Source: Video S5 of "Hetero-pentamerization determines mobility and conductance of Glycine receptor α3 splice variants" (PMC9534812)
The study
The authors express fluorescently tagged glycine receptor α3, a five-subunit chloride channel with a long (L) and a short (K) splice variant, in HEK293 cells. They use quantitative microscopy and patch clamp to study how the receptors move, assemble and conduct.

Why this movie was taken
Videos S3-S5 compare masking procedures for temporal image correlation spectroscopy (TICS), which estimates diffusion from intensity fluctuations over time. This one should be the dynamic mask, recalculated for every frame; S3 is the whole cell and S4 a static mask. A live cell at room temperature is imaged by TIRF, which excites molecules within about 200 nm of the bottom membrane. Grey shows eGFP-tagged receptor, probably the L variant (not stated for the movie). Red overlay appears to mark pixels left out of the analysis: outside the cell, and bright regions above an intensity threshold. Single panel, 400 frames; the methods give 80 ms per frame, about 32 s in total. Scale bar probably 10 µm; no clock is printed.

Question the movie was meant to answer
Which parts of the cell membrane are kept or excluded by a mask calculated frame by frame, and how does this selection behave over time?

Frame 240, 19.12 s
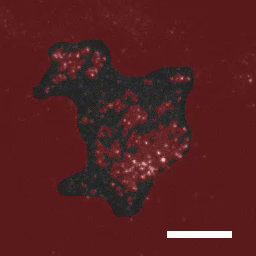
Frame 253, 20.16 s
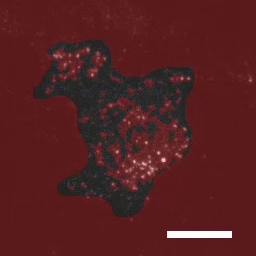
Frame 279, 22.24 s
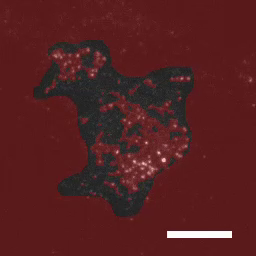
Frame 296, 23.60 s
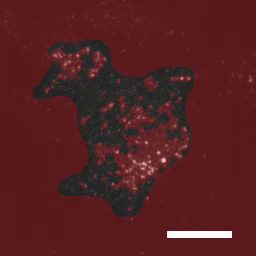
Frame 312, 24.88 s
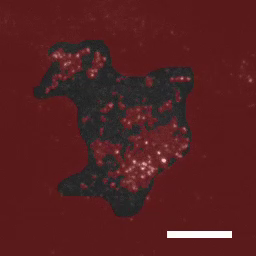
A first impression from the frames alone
A receptor-rich patch with no bright punctum becomes persistent at about 19-20 s and stays to the end. From 19.12 s, and in nearly every sampled frame from 20.00 to 31.92 s, a compact patch of about 1-1.5 µm is excluded close to this edge. It weakens briefly near 24.88 s. In the first 18 s the site is excluded only now and then and over a smaller area (for example 0.00, 6.32 and 13.68 s), and is often fully analysed. The notes do not describe it. Most haze borders flicker and the cell as a whole bleaches, so a patch that switches from occasional to lasting suggests a real local rise in receptor signal. It could be receptor spreading after delivery, a growing loose cluster, a receptor-bearing ER patch approaching the membrane, or membrane settling closer to the glass. The frames cannot separate these.

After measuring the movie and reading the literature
A faint receptor patch brightens and stays
In one cell, a faint patch of receptor signal about one micrometre across, near the cell edge, brightened about 18 seconds into the recording and stayed brighter to the end; it is one of several slow local changes in that cell and its cause is not known.

The tests that would decide the cause could not be run: no membrane dye, ER marker, surface-only tag or second suitable cell exists in these movies. What follows is one event in one cell.

The patch itself is real. Its site lies just inside the left concave edge. Counting every frame, its core is excluded 13% of the time before frame 225 and 96% afterwards, so the first reader's refutation, equal exclusion before 19 s, fails. Video S3 is the same recording without the cluster mask and shows what the mask was acting on: site minus ring rises from 3.3 to 8.9 grey levels while the ring and dim cell stay flat. The rise is centred at 18.2 s and takes about 1.9 s. Drift and display level are stable, and the frame-wide intensity correction cannot raise one spot. The abrupt switch in S5 is a threshold acting on a modest change.

It is not as special as it looked. Four sites in this cell switch toward lasting exclusion and twelve switch away from it; this is the second largest gain. Its intensity step is the largest in punctum-free areas and beats short-block shuffles, but 10 of 20 shuffles in 3.2 s blocks match it somewhere in the cell. The first reader's argument that most borders merely flicker, making this patch stand out, is therefore only partly right.

What it is remains open. Weak spots and, to the eye, a curved thread occupied the site beforehand, and faint tracks brighten and seem to merge at about 18 s. A ridge measurement, however, finds the site no more thread-like than the rest of the dim cell, and no matching local loss was found. The patch widens slightly in its first one to two seconds, then not at all for 12 s, which argues against free spreading after vesicle fusion but not against retained delivery. My leading guess, at 0.4, is rearrangement or approach of receptor-bearing material near the membrane, possibly ER. Confined surface clustering, slow fluctuation, delivery and local membrane approach all remain.

The paper does not report the event in the text and legends searched; it already separates mobile from static clusters, and Fig. 2F shows what appears to be this cell at one time point. The images of Fig. S4 could not be opened. Sudden appearance of ER-membrane junctions and persistent receptor delivery are known in other systems. The static mask excludes only 8 of the 41 late pixels, a small illustration of why the masks differ; the effect on diffusion estimates was not measured. Confirmed as an observation, low in interest.

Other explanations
1. Confined recruitment or growth of a loose surface α3L cluster: about 0.25. For: α3L is known to cluster, and the patch stays compact. Against: irregular shape and partial decline; no surface label.
2. Ordinary slow fluctuation of diffuse receptor signal, with no discrete event: about 0.12. For: 10 of 20 shuffles with 3.2 s blocks give an equal step somewhere; other sites switch on and off. Against: a fast 1.9 s rise and 14 s persistence at one place.
3. Vesicle delivery: about 0.12. For: half-radius is 2 px at 18.2-19.6 s and 3 px afterwards, with a sharper early peak, so slight early spreading is possible. Against: no bright diffraction-limited flash and no further spreading for 12 s.
4. Local membrane approach to the glass: about 0.09. For: near the edge, no particle arrival seen. Against: surrounding ring does not brighten. Not excludable without a membrane dye.
5. Display, drift, bleaching correction or mask flicker alone: about 0.02. S3 intensity rises locally while the ring is flat. The abruptness in S5 is a threshold effect on a graded rise.

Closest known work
Nearest opened: PMC9534812 (source): same cell, already distinguishes mobile from static clusters. What is left as new is only the time course of one patch.
PMC3632088 (opened, passages): STIM1-marked ER-membrane junctions appear suddenly at the cell periphery and then dissolve or stabilise. Same: sudden, sometimes lasting local signal. Differs: marker, migrating cancer cells, drug or heat, confocal.
PMC5069484 (opened, passages): TIRF of ER-membrane contacts and their remodelling. Differs: dedicated reporters, store depletion.
PMC4217495 (opened, passages): persistent receptor exocytosis retained at the insertion site. Differs: pH-sensitive tag, neurons, other receptors.
PMC6380216, PMC10445746: search listing only, not opened.

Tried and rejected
Rejected as sole cause: drift, display scaling, frame-wide bleaching correction, mask flicker. Rejected claim: that this site is unique in the cell. Failed to support my own reading: ridge test for a distinctive thread, local mass transfer (losses lie 20 px or more away by punctate features), longer-block shuffles. My earlier statement that the patch never widens is narrowed: slight widening in the first 1-2 s, none afterwards. A check was an empty run. Literature searches found no report of this event for glycine receptors.

